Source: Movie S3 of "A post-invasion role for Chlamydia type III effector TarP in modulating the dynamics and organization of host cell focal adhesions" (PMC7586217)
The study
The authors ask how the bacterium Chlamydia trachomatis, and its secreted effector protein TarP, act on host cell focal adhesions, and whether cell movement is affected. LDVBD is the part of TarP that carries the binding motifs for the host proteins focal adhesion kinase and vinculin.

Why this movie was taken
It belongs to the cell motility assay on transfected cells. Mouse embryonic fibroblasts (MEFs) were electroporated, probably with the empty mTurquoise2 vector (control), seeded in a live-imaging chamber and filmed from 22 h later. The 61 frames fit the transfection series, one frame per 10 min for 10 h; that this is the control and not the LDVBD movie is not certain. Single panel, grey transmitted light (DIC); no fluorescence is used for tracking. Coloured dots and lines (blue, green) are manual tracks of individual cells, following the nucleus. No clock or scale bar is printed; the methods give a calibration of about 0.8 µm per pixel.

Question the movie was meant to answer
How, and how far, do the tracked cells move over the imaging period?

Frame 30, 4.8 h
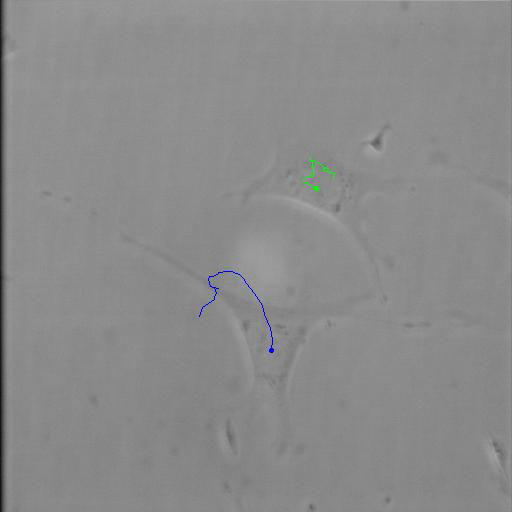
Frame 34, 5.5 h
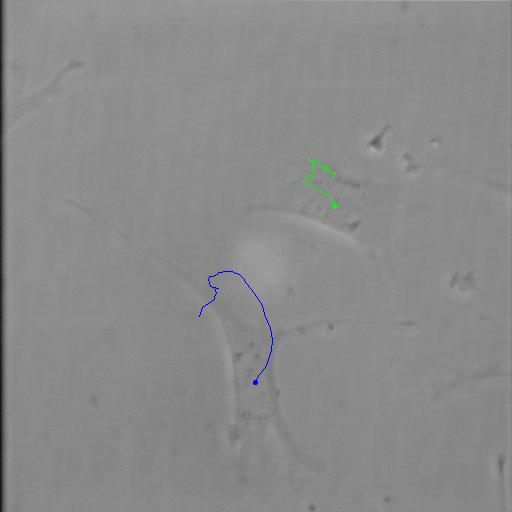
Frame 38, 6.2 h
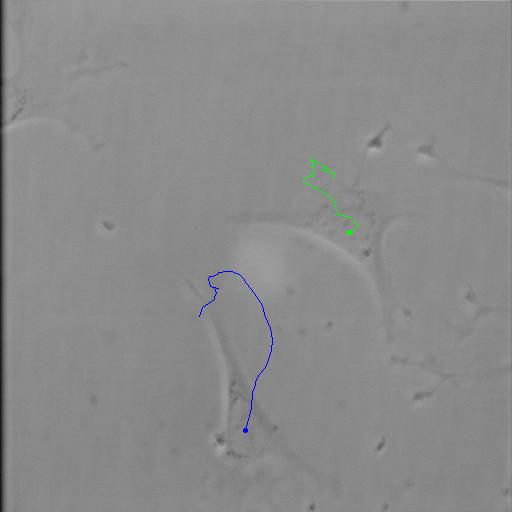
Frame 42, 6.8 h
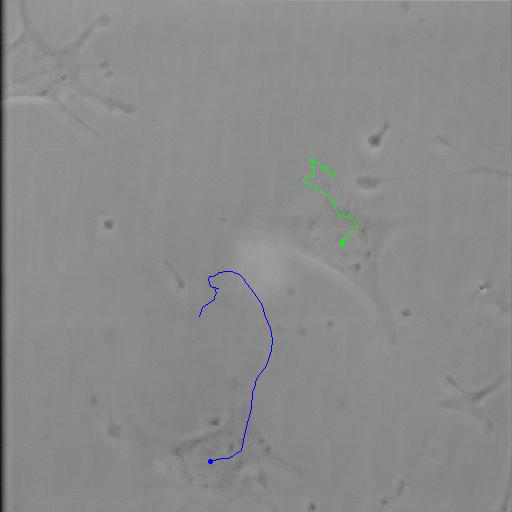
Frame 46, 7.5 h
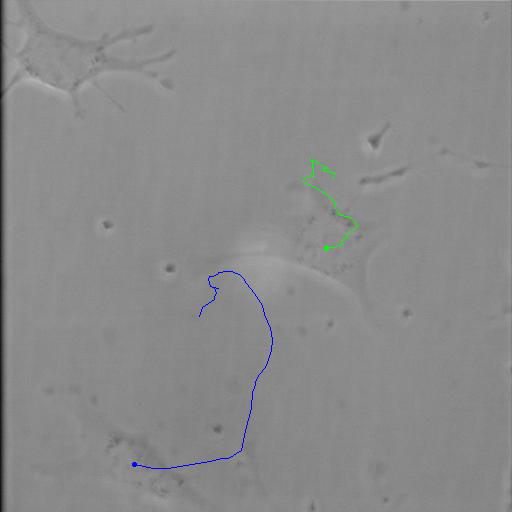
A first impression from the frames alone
A migrating fibroblast appears to remodel or partly take up an attached fragment, then turns sharply beside it. From 0.0 to about 5.0 h a thin spindle lies on the substrate ahead of the elongated cell, moving only slightly. The cell's front reaches it at about 5.3-5.7 h. The spindle then looks thicker and knobby, and at 6.2 h it sits at or under the cell margin. When the cell has moved on (6.8-7.3 h) only a small compact dot remains close to that place, and it stays until 10.0 h. The nucleus makes its near right-angle turn beside the same spot (6.3-6.8 h). The notes do not follow this object. Inference: the cell may have pulled, stripped or partly internalised material left by another cell, or used it as an anchor to pivot on. Established knowledge: cells elsewhere can take up migrasomes and other debris left by neighbours. DIC cannot show uptake, and the dot could instead be newly shed by the tracked cell.

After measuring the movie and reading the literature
Crawling cell bunches up debris, drops it behind
In one encounter, a thin attached scrap balled up when a crawling fibroblast reached it, moved up to about 24 µm with the cell's edge and was left behind as a small dot; nothing shows that it was eaten or that it made the cell turn.

This is one encounter: one cell, one scrap, one movie. Whether the scrap was pulled, stuck or partly swallowed cannot be tested in unlabelled DIC.

Two vector-transfected fibroblasts crawl over a surface carrying scraps of other cells. The first reader saw one cell reach a spindle-shaped scrap that later was a dot, and suggested partial uptake or an anchor for a turn.

The sequence is there. Before contact the object is a thin body 29-41 pixels long, slowly shortening; its early movement is mostly stage drift, shared by a speck and another scrap but not by camera dust. As the margin arrives, frames 31-36, it shortens, thickens, gains a bright rim and loses about 60% of its projected area. Another scrap is unchanged in those frames, so focus is not the cause. The body then moves with the left margin, up to about 24 µm, slides back a little and stays as a dot. Its area, 60-76 pixels, equals that of the compacted body at frame 36, 69 pixels.

Rounding up and carriage explain this best, but not securely. Contrast dips at frames 33-34, when the thin cell edge may cover the object, and at frames 38-39, when granules lie beside it. Small loss of material is not excluded. The only other scrap beside a tracked cell lengthened rather than compacted, and none of three other movies repeats the full sequence; in S2 a compact particle is merely shifted.

A newly shed dot is unlikely. Besides the followed positions, Fig S5, taken at the last time point, shows the tracked cell fluorescent but nothing visible at this dot.

The pivot idea is untested and has no support. The turn is 56-59 degrees, the nucleus is 26-30 µm away, and the same cell turns as much later without a comparable object beside it; a mock-infected cell in S1 also loops on clean surface.

A second event points the other way. A small dot is carried about 36 µm inward with another cell, and a fluorescent spot in Fig S5 matches its place in a cell without visible fluorescence. Inside, above or below is unknown.

The passages, Fig 8 and the legends read do not discuss these scraps. The nearest opened work shows cancer cells engulfing fibroblast tracks (PMC10431708); spreading cells also clear particles only below about 5 µm (PMC5691206). What remains is one ordinary, unlabelled instance.

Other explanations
(1) Partial uptake or stripping with the dot as remainder, about 15%. For: area falls about 60%; the cell edge may cover the object at f33-34; the contaminated contrast proxy is lower afterwards. Against: the fall in area comes with a brighter rim and darker core at f35-36, as in rounding up, and area does not fall further while the cell passes. DIC area is not mass.
(2) Spontaneous contraction or death of the scrap, coincident with contact, about 8%. For: slow shortening before. Against: the abrupt change falls in the frames of contact.
(3) Dot newly shed by the tracked cell and the spindle lost, about 5%. For: granules beside it at f38-39. Against: followed positions and no visible fluorescence at the dot; display threshold is a caveat.
(4) Focus or drift artefact, under 2%: the other scrap is unchanged and drift was over by about f19.
Separate claim, pivot or anchor for the turn: about 5%. Needed test, enrichment of turns near scraps, cannot be run with 1 contact. Against: the same track turns 45-51 degrees at f48-51 and 57-62 at f56-57 with no comparable object seen beside it, and the blue cell of S1 turns 48-76 degrees repeatedly with nothing in its way. Turns occur without scraps; this does not show that a scrap never contributes.

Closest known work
Nearest opened: PMC10431708. Fibroblasts leave substrate-anchored membrane tracks that cancer cells adhere to, pinch and engulf by clathrin structures. Same: a moving cell alters material left on the substrate. Different: labelled thin tubules, internalisation and guidance tested there; here 1 micron-scale scrap survives and is dropped.
PMC5691206 (opened): spreading aggregates clear deposited particles; those above about 5 µm are not internalised because uptake is slower than passage. Same: moving cells meet substrate-bound objects and large ones are not taken up. Different: collective, synthetic.
PMC2195451 (abstract only): phagokinetic track assay. PMC9786993 and PMC9023195 (abstracts only): migrasomes and uptake. PMC5712531 (abstract only): fibroblasts as non-professional phagocytes.
Left as new: only one unlabelled instance of round-up, carriage and release by a fibroblast; no mechanism. Searches reach titles and abstracts only.

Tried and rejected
Automatic blob tracking jumped to the overlay and fixed dust after f36; f37-61 redone by backward following and by eye. Phase correlation locked to camera-fixed dust; replaced by local template matching. Summed squared contrast as a proxy for mass is contaminated by cell edge and overlay; values are reported but not used. Green-track angles discarded because dot detection failed. Turn enrichment not testable with 1 contact. Movies S5 and S6 (HeLa trypsin) not opened as unsuitable.

